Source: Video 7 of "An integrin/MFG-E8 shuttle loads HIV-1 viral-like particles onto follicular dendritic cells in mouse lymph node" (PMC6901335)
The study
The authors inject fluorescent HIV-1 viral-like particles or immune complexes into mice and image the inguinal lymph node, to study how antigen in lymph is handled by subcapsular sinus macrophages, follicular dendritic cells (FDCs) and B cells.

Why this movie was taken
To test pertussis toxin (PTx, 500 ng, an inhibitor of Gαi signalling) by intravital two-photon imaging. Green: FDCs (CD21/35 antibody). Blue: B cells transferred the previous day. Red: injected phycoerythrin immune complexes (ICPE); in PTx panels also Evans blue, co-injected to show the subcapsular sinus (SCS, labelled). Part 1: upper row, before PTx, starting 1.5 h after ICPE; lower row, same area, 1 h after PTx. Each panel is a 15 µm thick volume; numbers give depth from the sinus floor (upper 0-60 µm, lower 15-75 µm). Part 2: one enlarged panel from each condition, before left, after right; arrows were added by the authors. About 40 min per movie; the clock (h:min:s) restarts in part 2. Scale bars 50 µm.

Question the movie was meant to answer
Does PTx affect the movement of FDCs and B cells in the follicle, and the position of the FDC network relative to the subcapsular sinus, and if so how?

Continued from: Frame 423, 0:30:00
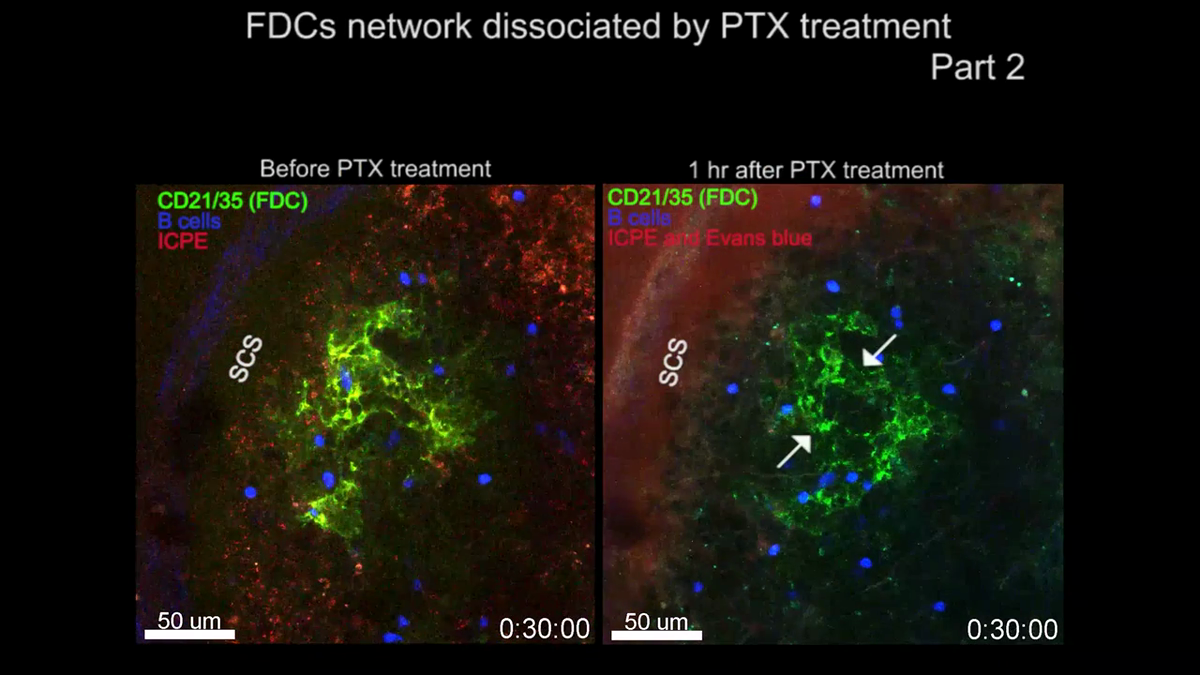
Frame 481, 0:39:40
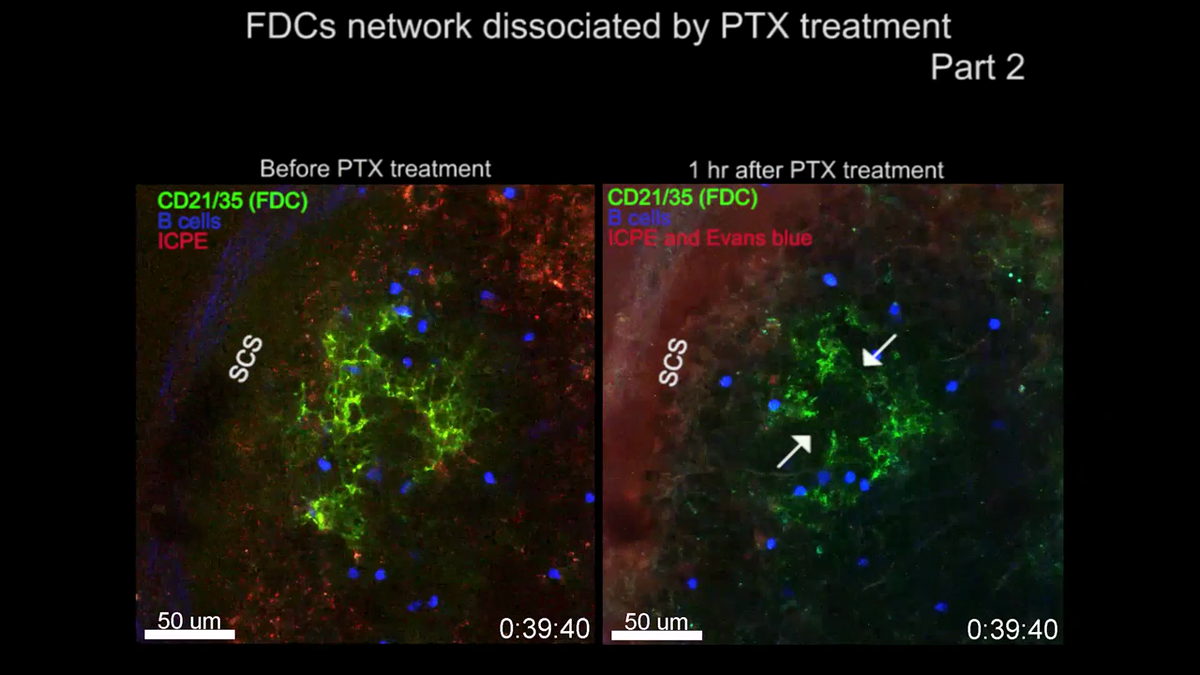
Before PTx, the B cell that had paused in the dense FDC core resumes crawling. It moves roughly 50 µm along the FDC branches to the mesh's upper edge, averaging about 5 µm/min with a brief slowdown on the way, and several other B cells gather there. Its stop was therefore a temporary hold, and FDC processes may serve as its track. One long-static sinus-facing B cell also disappears from the volume. The FDC core dims slightly but keeps its loops and main branches.

After PTx, B cells stay arrested, including the row along the lower cluster. The FDC network's sinus-facing rim breaks into separate patches and its open centre widens, while the opposite rim remains joined. Label is lost about equally from both rims and the untreated network dims to a similar degree without breaking up, so fading alone does not explain the gaps. The sinus-facing branches shift nearly 3 µm toward the SCS and the opposite rim about 1 µm, which pulls the two slightly apart. Both findings modestly strengthen the case for loosened FDC contacts, though thin bridges are the first to be lost as signal falls and a small tilt or depth shift could contribute. The movement is toward the SCS, so it is not a retreat.

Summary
In lymph nodes generally, B cells crawl through the follicle guided by chemokines such as CXCL13, acting through Gαi, and deliver immune complexes to FDCs. Before PTx, B cells rearranged among FDC branches within minutes throughout the recording. Some paused in the dense core and then left; one later crawled about 50 µm along FDC branches (part 2, about 0:30 to 0:39). FDC processes reshaped locally by roughly 1-2.5 µm every few minutes. From 0:00 to 0:30 the mesh also thinned near the sinus floor and appeared up to 10 µm deeper, but ICPE deposits shifted with it, so the tissue or focus probably moved.

One hour after PTx, B cells kept the same neighbours to 0:40. FDCs started deeper, with a small cluster at 15-30 µm and an arc at 30-45 µm; by 0:15 FDCs and B cells had risen together by about 8 µm, then FDC label faded in all layers. The panels labelled 45-60 and 60-75 µm are probably interchanged. In part 2, the open arc filled in by 0:10, then its brighter branches separated from about 0:20 and its sinus-facing rim lay in patches by 0:39:40. Loss of Gαi-dependent crawling explains the B-cell arrest; the FDC changes have less certain causes.

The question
Yes for movement, less clearly for position. PTx nearly abolishes B-cell crawling: typical displacement in 3 min falls from about 3-4.5 µm to about 1 µm, and up to 40% of movements exceed 6 µm before but 6% or fewer after. This agrees with B cells lacking Gαi2 and Gαi3, which show little or no motility in lymph nodes (PMC3747273). FDC process movement also falls, by about half overall, but direct Gαi dependence cannot be separated from loss of jostling by B cells.

On the authors' depth scale the FDC network lies farther from the sinus floor after PTx, by about 15 µm compared with the end of the baseline and up to 30 µm compared with its start. The fibrous band along the SCS is offset by the same step and the sideways FDC-to-SCS distance is unchanged, so a shifted depth reference could account for it. Late fragmentation at 30-45 µm, absent from the equally dimmed untreated network, supports partial dissociation, though the deeper layers stayed largely joined. Without a vehicle control, elapsed time and repeated imaging remain alternatives.

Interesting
1. B cells pause for minutes in the FDC core, then leave, one apparently following the branches. FDCs may provide both tracks and antigen-sampling sites. The pauses are clear, contact and sampling are not. Test by high-resolution tracking with B-cell calcium reporters, comparing antigen-specific and nonspecific cells.

2. Before PTx, B cells move less near the sinus floor (about 3 µm in 3 min at 0-15 µm) than at 45-60 µm (about 4.5 µm). Cells near the sinus may be held by antigen-bearing macrophages. Confidence is low to moderate, because denser deep layers inflate apparent movement and macrophages are not labelled. Test by labelling CD169 and comparing antigen-loaded with antigen-free nodes.

3. The FDC network breaks up in the 30-45 µm layer after PTx while deeper layers stay largely joined. Contacts at the network's sinus-facing side may depend more on Gαi or on lymphocyte support. Confidence is low to moderate, since fading removes thin bridges first. Test with drift-corrected volumes using a stable stromal reference, and with PTx-resistant Gαi expressed only in FDCs or only in B cells.

4. ICPE at the follicle margin declines before PTx. This could reflect clearance or altered transport, but FDC label falls too, so bleaching could explain it, and after PTx ICPE shares its signal with Evans blue. Test with photostable complexes and quantified FDC-bound antigen in vehicle-treated nodes.

